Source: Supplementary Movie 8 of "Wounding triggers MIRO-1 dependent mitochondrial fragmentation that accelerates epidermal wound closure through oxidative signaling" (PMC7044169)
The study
The authors wound the skin (epidermis) of living late L4 or young adult worms with a laser or needle, image mitochondria and other cell structures, and compare wild type with mutants. One gene studied is miro-1, which encodes a mitochondrial Rho GTPase of the outer mitochondrial membrane, known as an adapter for transport along microtubules.

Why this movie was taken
It is the unwounded baseline; no wound is made. Top panel: animal without the miro-1 mutation. Bottom panel: miro-1 mutant (the related text names the allele tm1966). In both, mito::crimson (red) labels epidermal mitochondria and GFP::TBB-2 (green) labels microtubules; both are expressed from the epidermal col-19 promoter. Yellow or orange means red and green signals overlap. Spinning disk confocal. The printed clock runs from 00:00 to 04:05 (read as min:s), about 5 s per frame over 50 frames. Scale bar 10 µm.

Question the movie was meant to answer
How are mitochondria and microtubules arranged in the unwounded epidermis, how do they behave over several minutes, and does either differ between the two genotypes?

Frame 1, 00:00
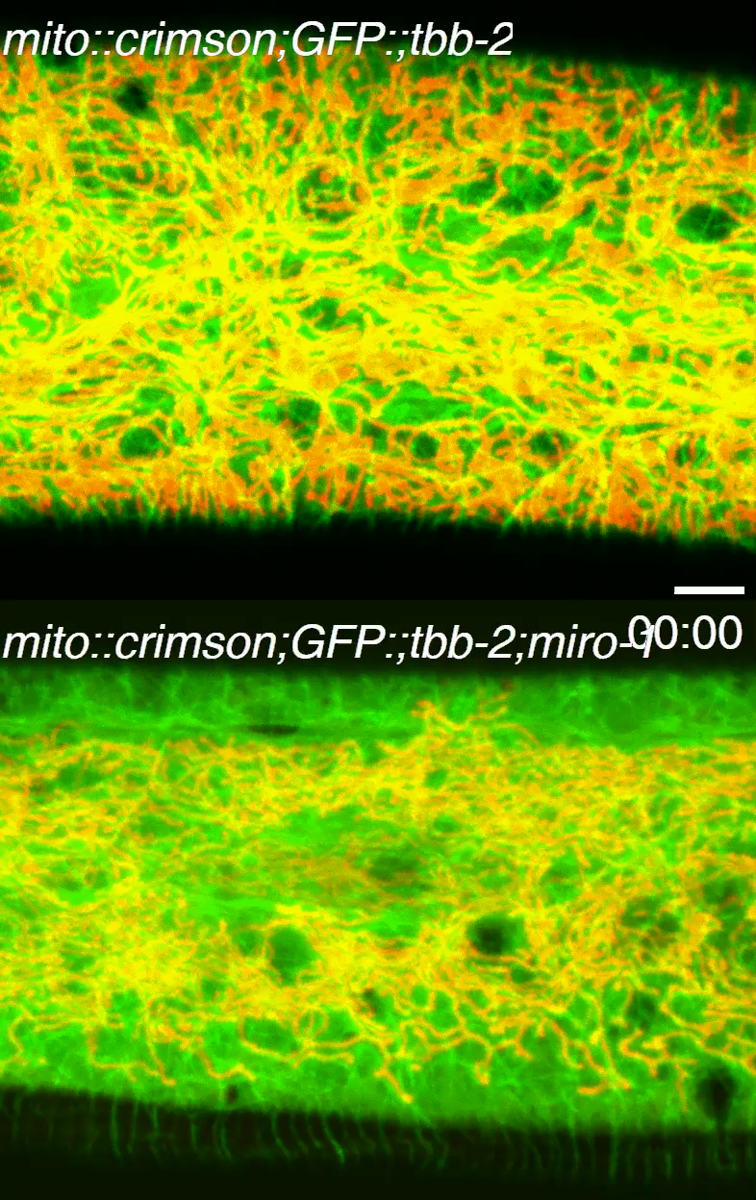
The adult worm's skin is mostly one large syncytium, hyp7, a cytoplasmic sheet beneath the cuticle in which many nuclei share one pool of mitochondria and microtubules. Mitochondria supply ATP, buffer calcium and signal, and they can move, fuse and divide. Microtubules serve as tracks for them, and in C. elegans neurons MIRO-1 helps couple mitochondria to kinesin-1 and dynein (PMC7782850). The movie asks whether, before any injury, losing MIRO-1 changes where epidermal mitochondria sit, their shape, or their movement.

In the animal with intact miro-1, mitochondria form a dense, branched network that reaches within about 1 µm of the epidermal edge, where short tubules lie crosswise. In the mutant, mitochondria are still long tubules, but they crowd the middle. On one flank they thin to winding, free-ended strands that leave some 7 µm of tubulin-filled margin; on the other they stop along a nearly straight line, crossed by one branched tuft. Fine, regularly spaced microtubule bundles still run around the mutant's body, as known over muscle, where hyp7 thins to about 50 nm (PMC5053806). Poor outward transport could explain the bare margins, but so could body orientation or depth. Rounded spaces are probably nuclei or vesicles; short mitochondria cross the largest one in the intact animal, above or below it. Overlap in this crowded sheet does not prove attachment, and motility cannot be judged yet.

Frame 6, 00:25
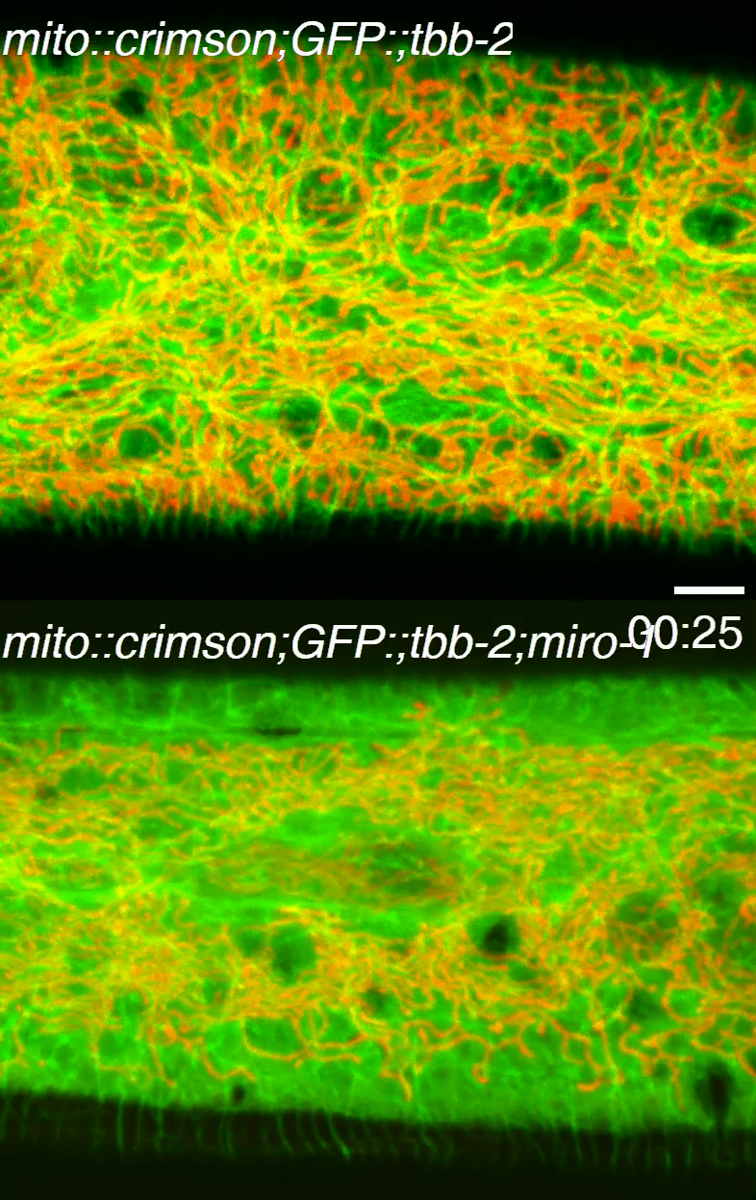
Over these 25 seconds most mitochondria in both animals hold their positions, yet the mutant's sparse flank is already remodelling. A small round mitochondrion lying free beside a looped tubule at 00:10 touches it by 00:15 and is joined to it by 00:25, so it has probably fused. Next to it, the space between two tubules fills with fainter mitochondrial signal rimmed by brighter edges, as if tubules were flattening into a sheet. Fusion machinery therefore seems to work without MIRO-1, although a superimposed neighbour could look similar. No mitochondria advance across the tubulin-filled margins. In the intact animal, the branched network keeps its layout around the same spaces. In other cells, motor-driven mitochondria often travel at 0.1–1 µm/s, so sustained runs could have covered several micrometres; most of these tubules are probably held by their connections, by tethers or by the crowded cytoplasm.

The overlap falls steeply within ten seconds in both animals because a mitochondria-shaped part of the signal in the GFP channel fades, most likely by bleaching. Mitochondria and microtubules themselves do not separate, so the strong first overlap says little about attachment. The microtubule arrays, including the mutant's circumferential bundles, persist, so track collapse does not explain the uneven mitochondrial distribution here.

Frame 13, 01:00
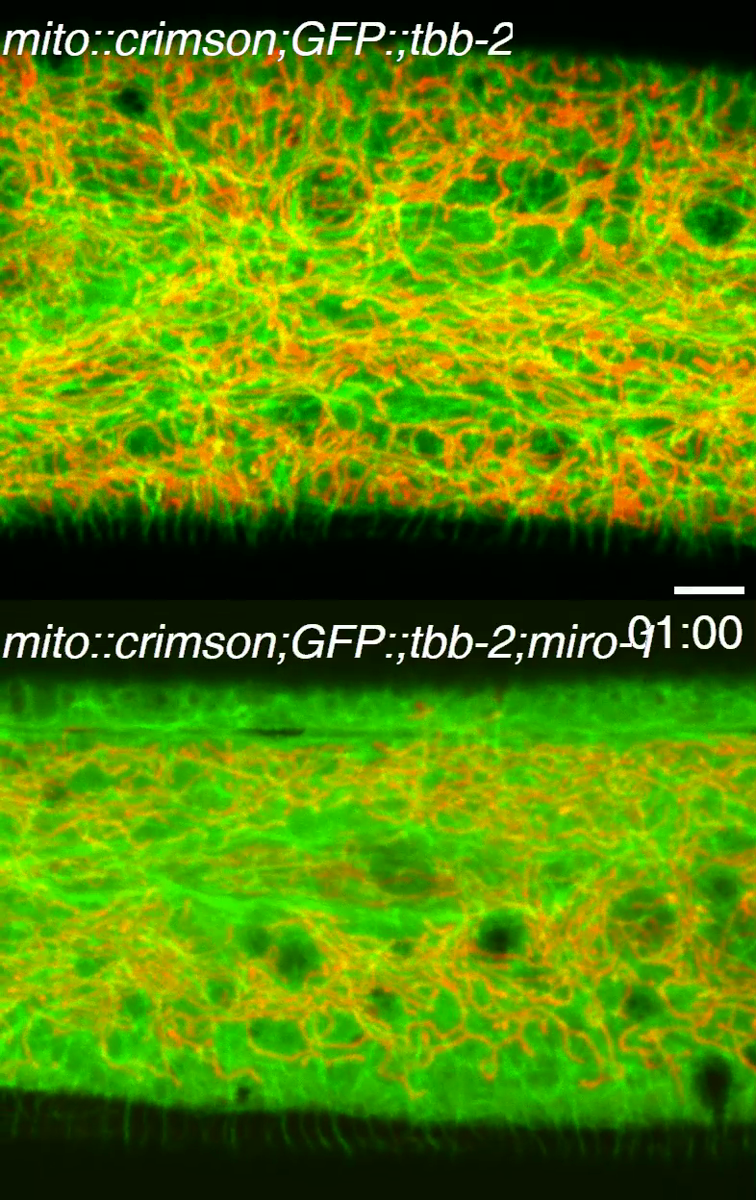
The mitochondrial networks adjust locally while their overall layout stays put. In the intact animal, linking tubules around the organelle-free spaces change course or clarity, and one elongated mitochondria-poor pocket narrows as a neighbouring tubule moves across it. Bending, sliding or remade junctions could do this, but neighbouring structures also sharpen or fade together, so a slight shift of the sheet through focus may contribute.

In the mutant, a small closed loop on the sparse flank opens between about 00:25 and 00:35, and its freed end stays apart as a hook. Local breakage of a mitochondrial ring is the simplest reading, so division or unlinking can still occur without MIRO-1. Mitochondria still do not fill the tubulin-rich margins. Over a minute, then, the uneven distribution is stable rather than a passing gap in traffic, which fits weakened outward transport but also anchoring or anatomy. The branched tuft beyond the opposite border fades faster than the neighbouring network, and the circumferential microtubules past the mutant's edge become shorter in view. Both changes, like the clearer longitudinal bundles beside the central lens-shaped region, probably reflect changing depth rather than retreat or new polymer.

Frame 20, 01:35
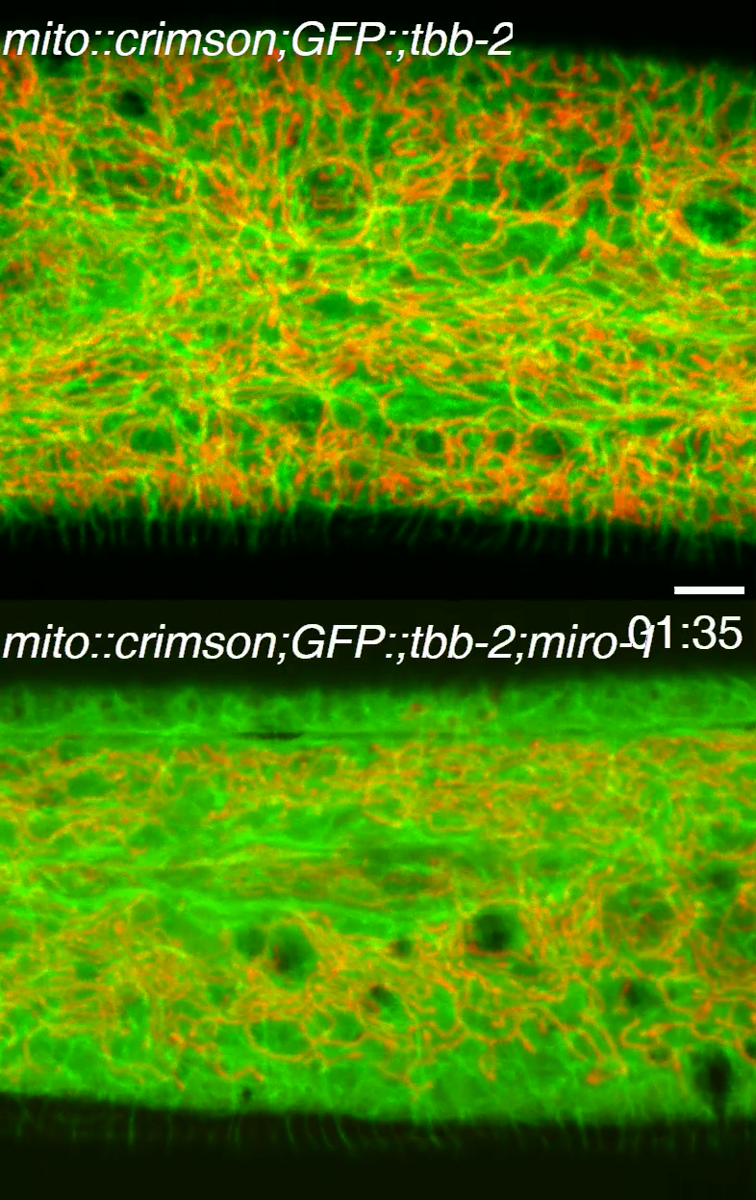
The epidermis of both animals keeps its overall arrangement while single tubules lose or reshape connections. In the intact animal, a short link bridging a mitochondria-poor pocket thins and disappears by about 01:35, leaving one tubule with a free end. This looks like unlinking of a branch, although a faint bridge could also have left focus. Curved tubules and microtubules still encircle the rounded spaces, and an arc beside one becomes more distinct. The surrounding microtubules may guide mitochondria around these obstacles, but encirclement alone does not show attachment.

In the mutant, the tubules of the sparse flank persist, and a junction where several meet keeps opening into a small triangle with bright rims and a fainter middle. Mitochondria there seem to spread into thin sheets or open rings, and the margin beyond them still lacks mitochondria. The hook formed from the opened loop stays open. The central lens-shaped area looks less dark as longitudinal microtubules become more visible across it; it contains fine, lengthwise mitochondria and lies where lateral seam tissue would be expected, so it is probably part of the seam or the epidermis beside it. Because mitochondria soften at the same time, a focal shift is likelier than polymer growth. The distribution still differs more clearly than motility.

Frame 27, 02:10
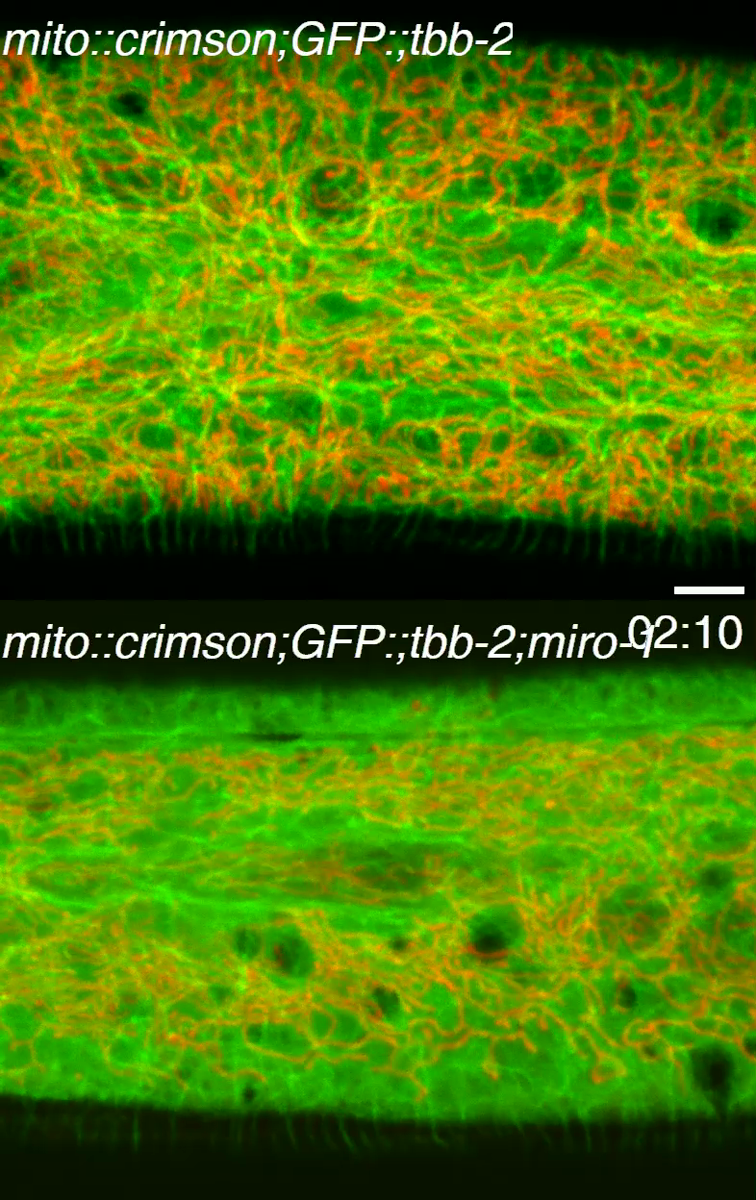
Mitochondria in the mutant's sparse flank break a connection. At 01:50 a long tubule still runs into the triangular junction; by 01:55 its end has come free, and it swings across to lie against a neighbouring loop at 02:00–02:10 while the triangle stays behind. The abrupt release, followed by movement of the freed end, favours real division over a change of focus. Tubules can therefore divide and swing over a micrometre or more without MIRO-1, whether pulled by residual motors or relaxing elastically. The freed end moves beside the network, not out into the tubulin-filled margin.

Elsewhere both networks hold their layout for over two minutes. The longitudinal microtubules across the mutant's central lens-shaped region fade and its darker interior reopens, which supports a sheet drifting through focus rather than microtubules growing and breaking down. In the intact animal, individual tubules stand out more clearly and the microtubule arc around one rounded space is less distinct, again probably a change of depth. MIRO-1 loss is still associated with sparse margins, which were probably set before imaging, and local mitochondrial remodelling continues there.

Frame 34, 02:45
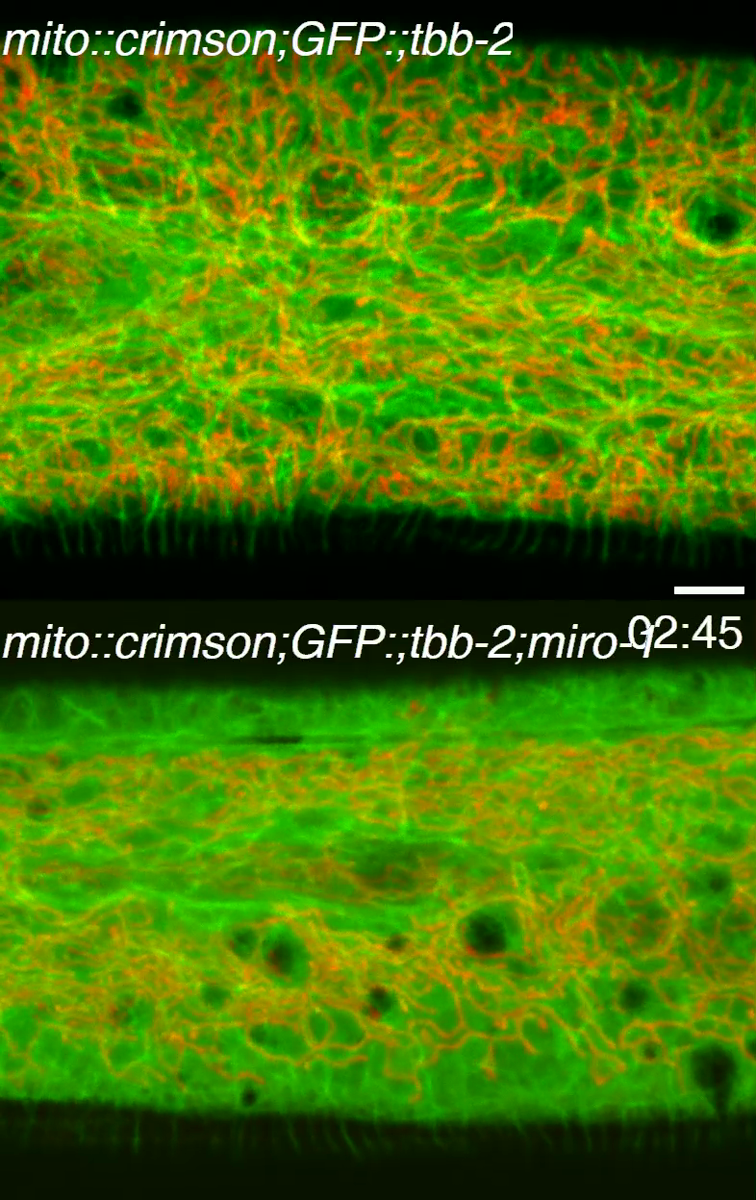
A small isolated mitochondrion in the mutant makes a fast run. After hovering in the sparse flank, it moves about 2.4 µm between 02:30 and 02:35, roughly 0.5 µm/s and towards the network, and then disappears as a tubule tip there lengthens into a curl by 02:45. It has probably fused with that tip, though the two were not resolved at the moment of contact. The speed fits motor-driven transport, so mitochondria seem able to move along tracks without MIRO-1; this run is inward, away from the empty margin. Nearby, the free end of a bent tubule meets its neighbour at about 02:20 and the pair forms a closed arch, a second likely fusion.

In the intact animal, the mitochondrial network keeps its layout while microtubules at one edge of the rounded space draw into a compact, star-like convergence. Bundles may be sliding together or gaining polymer, but bundles crossing as they enter focus would look the same. The worm epidermis organizes microtubules without centrosomes (PMC4608005), so this need not be a nucleation site. Nearby mitochondria do not stream toward it.

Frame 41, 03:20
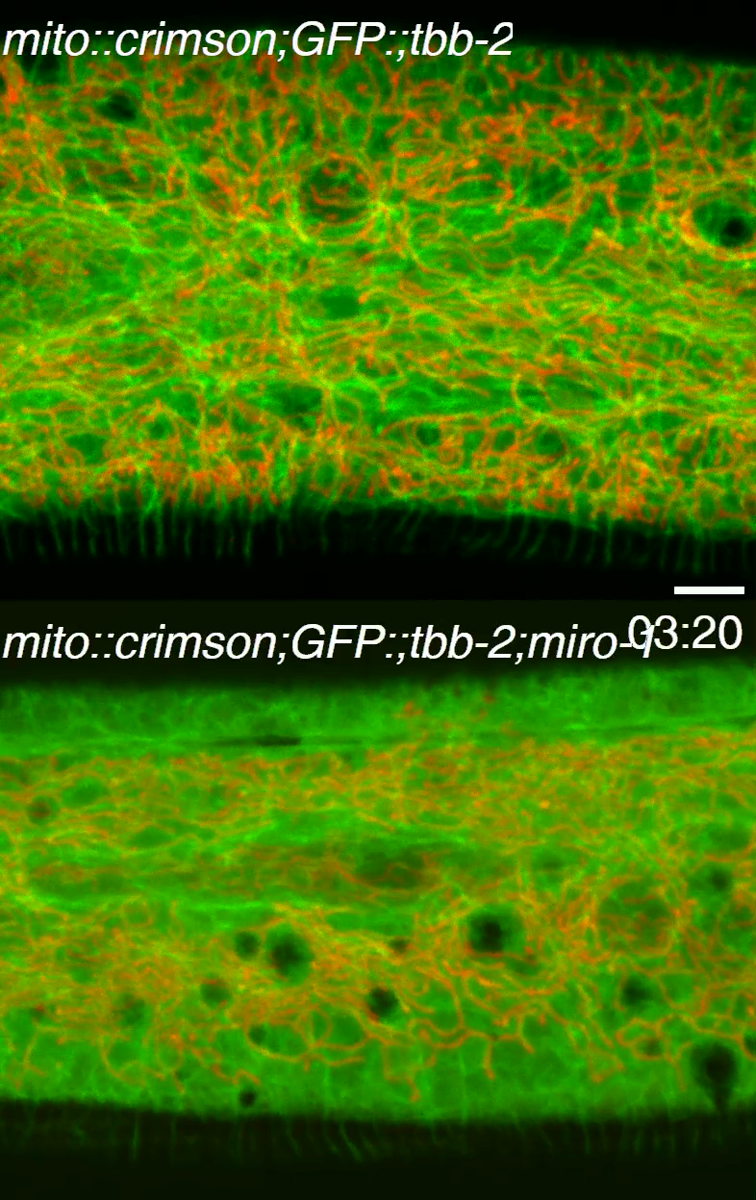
The mutant's mitochondria go on fusing and dividing along the sparse flank. The curled tubule tip that grew as the small mitochondrion vanished retracts, and at 03:15 a separate round mitochondrion lies beside it again. This fits a transient fusion followed by release, although an organelle passing out of focus and back cannot be excluded. Farther along, the tubule that had earlier come away from the triangular junction also separates at its other end by about 03:05, leaving an isolated rod some 5 µm long. Neither product enters the bare margin, so remodelling here does not spread mitochondria outward.

In the intact animal, a bar crossing a small mitochondria-poor pocket near one edge of the epidermis disappears, so the tubule around the pocket becomes one continuous arc; the bar may have detached or slid to the rim. The star-like microtubule convergence beside the rounded space stays bright relative to the sheet but loosens into arms, two of which run off as bundles. That fits bundles shifting or crossing at changing depth rather than loss of polymer. The network as a whole is not redistributed in either animal, so arrangement still separates them more clearly than remodelling.

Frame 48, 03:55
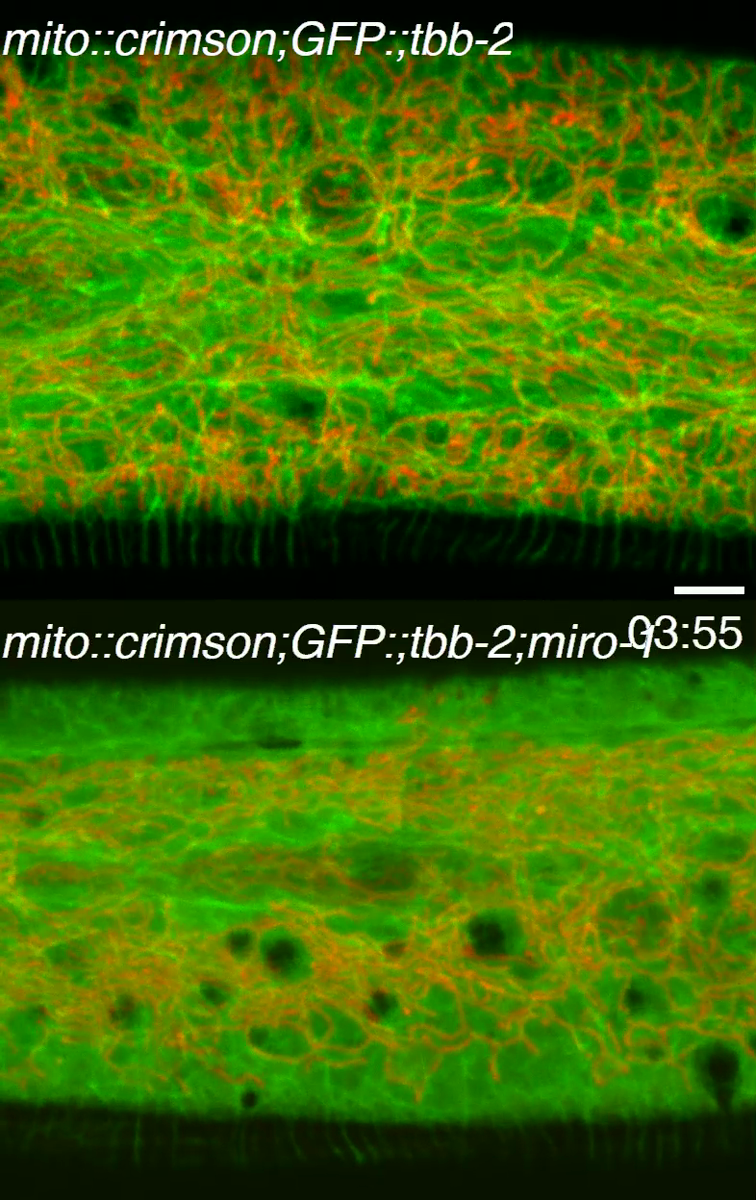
The intact animal twitches, carrying its epidermis as one sheet. Around 03:30 the tissue swings by roughly 1–3 µm and recoils, and by 03:35 mitochondria and microtubules have settled into the same new positions, up to about 2 µm from where they were. The mitochondria were caught mid-movement and the microtubules just before it, so their brief mismatch is not detachment. This is a body movement, not a burst of transport, and both networks survive it: the mitochondrial arc around the small pocket is still there at 03:55.

Beside the rounded space, the star-like microtubule convergence persists after the twitch and then, by 03:45–03:55, gives way to short, nearly parallel bundles. Bundles could be sliding apart, or a slightly different depth could now be in view. Nearby mitochondria keep their general layout.

In the mutant, a short side branch separates from its tubule at about 03:50, another likely division, and the isolated rod remains detached. Loops on the sparse flank do not spread into the margin. Nearly four minutes of stability makes a brief traffic pause an unlikely cause of the sparse margins, but does not show that lost MIRO-1 transport created them.

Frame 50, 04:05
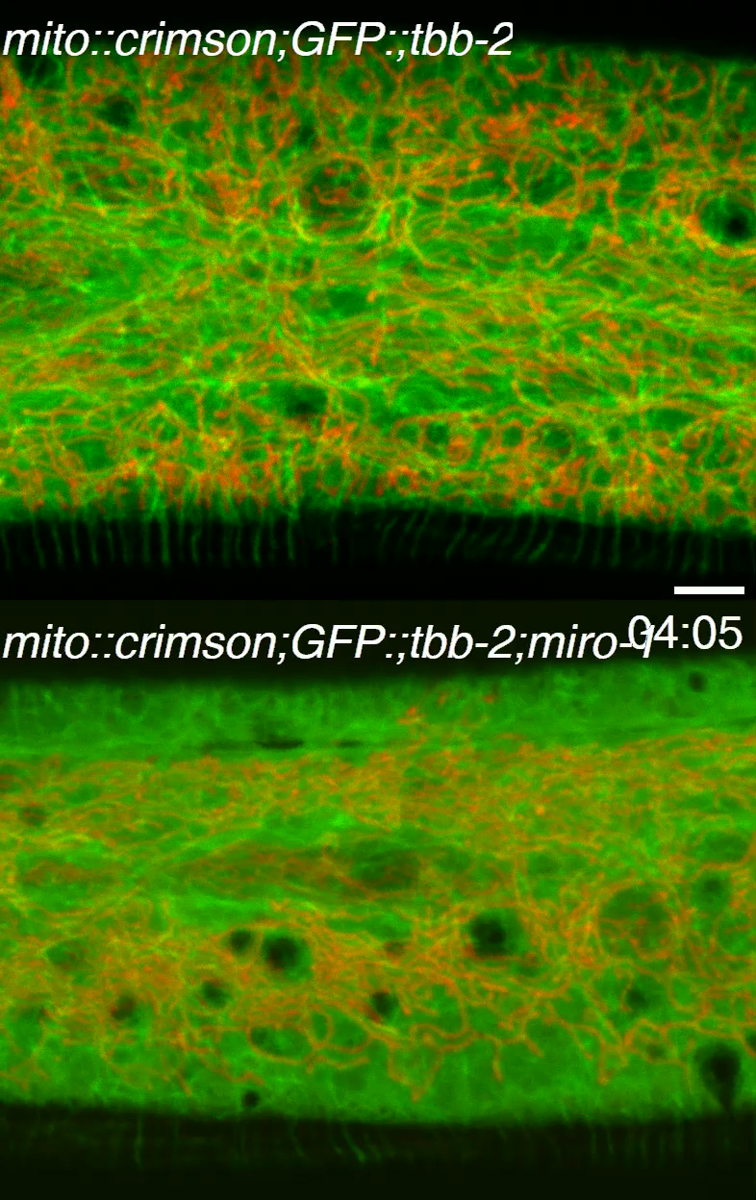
Over the last ten seconds the mutant's sparse flank is still remodelling. A corner of the triangular junction meets the neighbouring loop, with a bright point where they touch at 04:05; this may be a fusion, but the recording ends too soon to tell contact from a lasting join. The side branch cut off earlier remains separate and shortens, and the isolated rod stays beside the network. None of these mitochondria enters the margin.

In the intact animal, the short microtubule bundles beside the rounded space bend slightly but persist. The convergence nearer the edge also remains, with mitochondria lying along several of its arms; this fits shared tracks, though not proof of attachment. No sustained run can be followed.

Much of the mutant's GFP::TBB-2 is diffuse, particularly in the margins, and may be unpolymerized tubulin or unresolved microtubules, so those margins need not be well supplied with tracks.

At baseline, then, the mutant keeps a tubular network that moves locally, joins and breaks, and some ordered microtubules, but has a more restricted mitochondrial distribution. With one animal per genotype, MIRO-1-dependent positioning is plausible, but no general motility defect is shown.

